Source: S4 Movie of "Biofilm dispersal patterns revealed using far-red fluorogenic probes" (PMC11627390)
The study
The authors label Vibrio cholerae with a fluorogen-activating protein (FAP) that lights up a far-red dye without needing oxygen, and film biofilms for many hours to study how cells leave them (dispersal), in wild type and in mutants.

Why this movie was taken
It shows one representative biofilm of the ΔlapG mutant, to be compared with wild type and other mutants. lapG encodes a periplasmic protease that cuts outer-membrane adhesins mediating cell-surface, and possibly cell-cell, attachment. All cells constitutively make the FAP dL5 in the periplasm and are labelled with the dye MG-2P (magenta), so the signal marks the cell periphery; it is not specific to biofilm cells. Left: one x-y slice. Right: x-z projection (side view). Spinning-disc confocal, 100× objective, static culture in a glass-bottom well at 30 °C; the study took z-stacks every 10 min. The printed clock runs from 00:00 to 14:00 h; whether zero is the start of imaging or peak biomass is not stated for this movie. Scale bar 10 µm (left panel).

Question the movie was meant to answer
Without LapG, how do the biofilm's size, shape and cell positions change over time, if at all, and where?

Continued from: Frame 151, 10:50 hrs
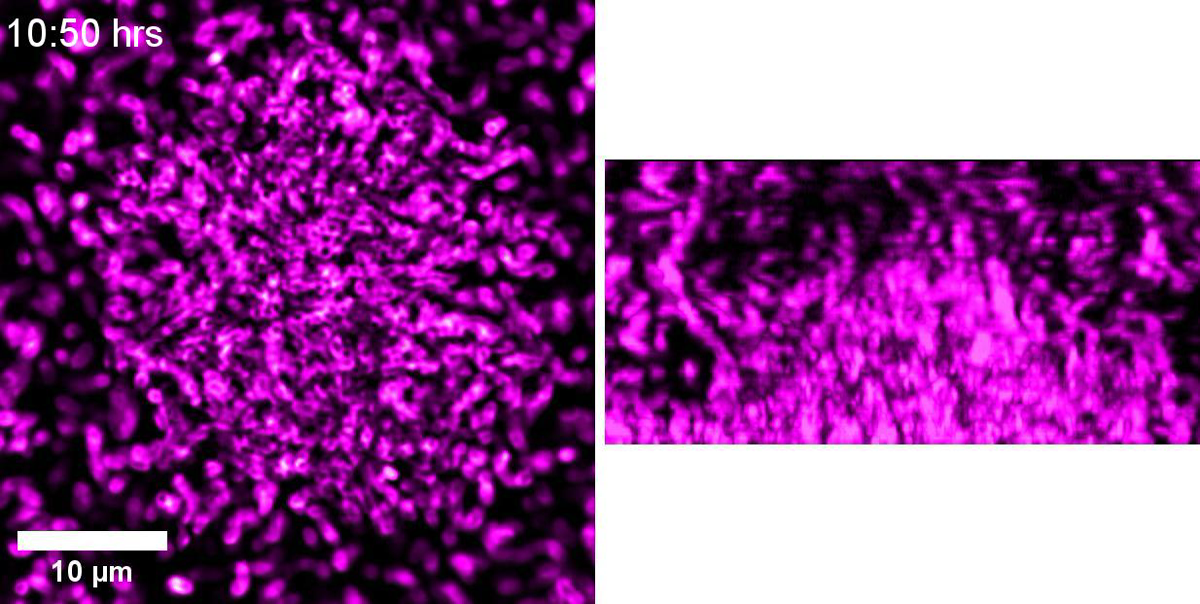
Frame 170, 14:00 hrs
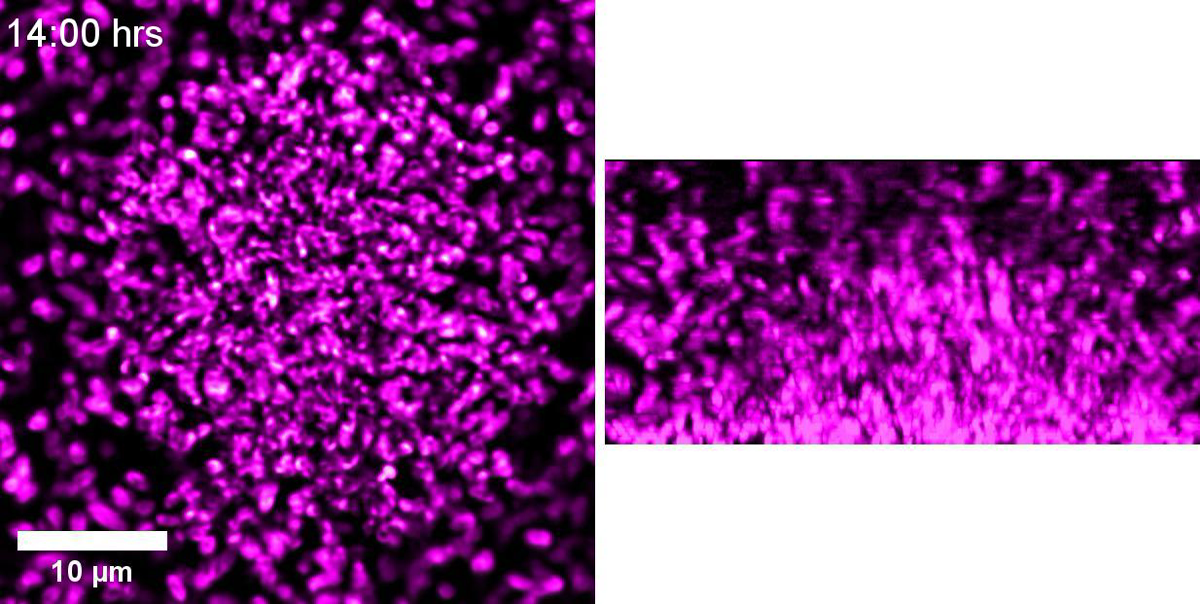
The ΔlapG biofilm ends the recording as a dense, anchored dome. The bright cell near the lower rim keeps its place from 10:50 to 14:00, a bright group inside one flank keeps its height, and the pattern of outlines in the core is almost unchanged over each hour, more stable than at any earlier stage. Outside, no arrangement of cells survives ten minutes. The part that stays in place is about 31–32 µm across in the slice, some 14% less area than just before the crowd formed, and its anchored top is slightly lower. A thin outer layer has probably loosened or left, although passing cells also blur that edge.

The core's fine mesh of periplasmic outlines turns into short, rounded profiles with more dark space between them. Most of that change comes between 10:40 and 11:20, as the swimmers stop, and little follows. Cells shrinking or changing state in place would do this without leaving.

The surrounding cells stay slow to the end, with only brief, fainter streaks above the dome. In the wild-type movie, the colony's area in the slice falls to about a quarter of its peak by 07:20. Without LapG far more is kept, as uncut adhesins would predict; in earlier brightfield work about 55% of ΔlapG biomass remained at 16 h against about 6% in wild type [PMC7768729].

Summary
Division, matrix and adhesins build a *V. cholerae* biofilm; in other work, LapG helps cells leave by cutting the adhesins FrhA and CraA when c-di-GMP falls [PMC7768729]. Without LapG, this colony grew from about 32 to 36 µm by 02:10 and its peak rose about a fifth, roughly half as much volume again, while its rods shortened. It was largest at about 02:30. By 05:50 its area in the slice had slipped about 7% and one low flank had thinned; rim rods became plumper cells separated by gaps, gaps opened in the core too, and free cells multiplied. From 05:50 to 10:30 the outline held and most cells kept their places for hours, although an apical cap was lost between 06:30 and 06:40. Between 10:30 and 10:50 the free cells stopped swimming and crowded the dome as drifting rods, and they stayed slow. The core's outlines became short and disordered over the same time, then scarcely changed. At 14:00 the anchored part was still about 31–32 µm across. The file then replays the same 14 hours.

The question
Largely answered for this biofilm. Without LapG, it enlarges until about 02:30, shrinks slightly at its flanks by 05:50, then keeps its footprint, its domed shape and most cell positions through 10:30, with only its apex and exposed surfaces rearranging. Gaps open in rim and core between about 02:30 and 06:00 and widen again around 10:50, without a cavity. By 14:00 the area that stays anchored is about 14% smaller than before the crowd formed, probably from a thin outer layer. The wild-type movie differs sharply: its colony thins from the outside until the area in the slice is about a quarter of its peak by 07:20, leaving a fixed core. Losing LapG therefore limits how much of the colony escapes, in line with about 55% of biomass remaining at 16 h against about 6% in wild type [PMC7768729]. One biofilm per strain, of different starting size, cannot give the size of the effect, and nothing here shows the adhesins themselves.

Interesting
1. Cells became much shorter and rounder between 00:00 and 14:00. Starvation probably causes division without regrowth, and this shrinkage could open gaps without departure. I am confident of the change, less of the cause, since tilt contributes. Segmenting and tracking cells in 3D, with and without added nutrients, would test it.

2. Free cells stopped swimming almost together between 10:30 and 10:50 and did not recover, while the core's outlines changed at the same time. Wild type, ΔcheY and ΔrbmB show the same arrest about an hour earlier on their clocks, so it is not caused by losing LapG. Falling energy, for instance from oxygen or nutrient depletion, is a guess. Fast imaging with an oxygen sensor, and adding fresh medium at the arrest, would test it.

3. After growth ended, cells became fixed in place, in the rim clusters as well as the core, and the remaining wild-type core is just as fixed. LapG may therefore decide which cells can leave rather than how firmly the others are held. I am fairly sure of the pattern, unsure of the reading. Matrix and adhesin labelling, plus tracking of single cells in both strains, would test it.

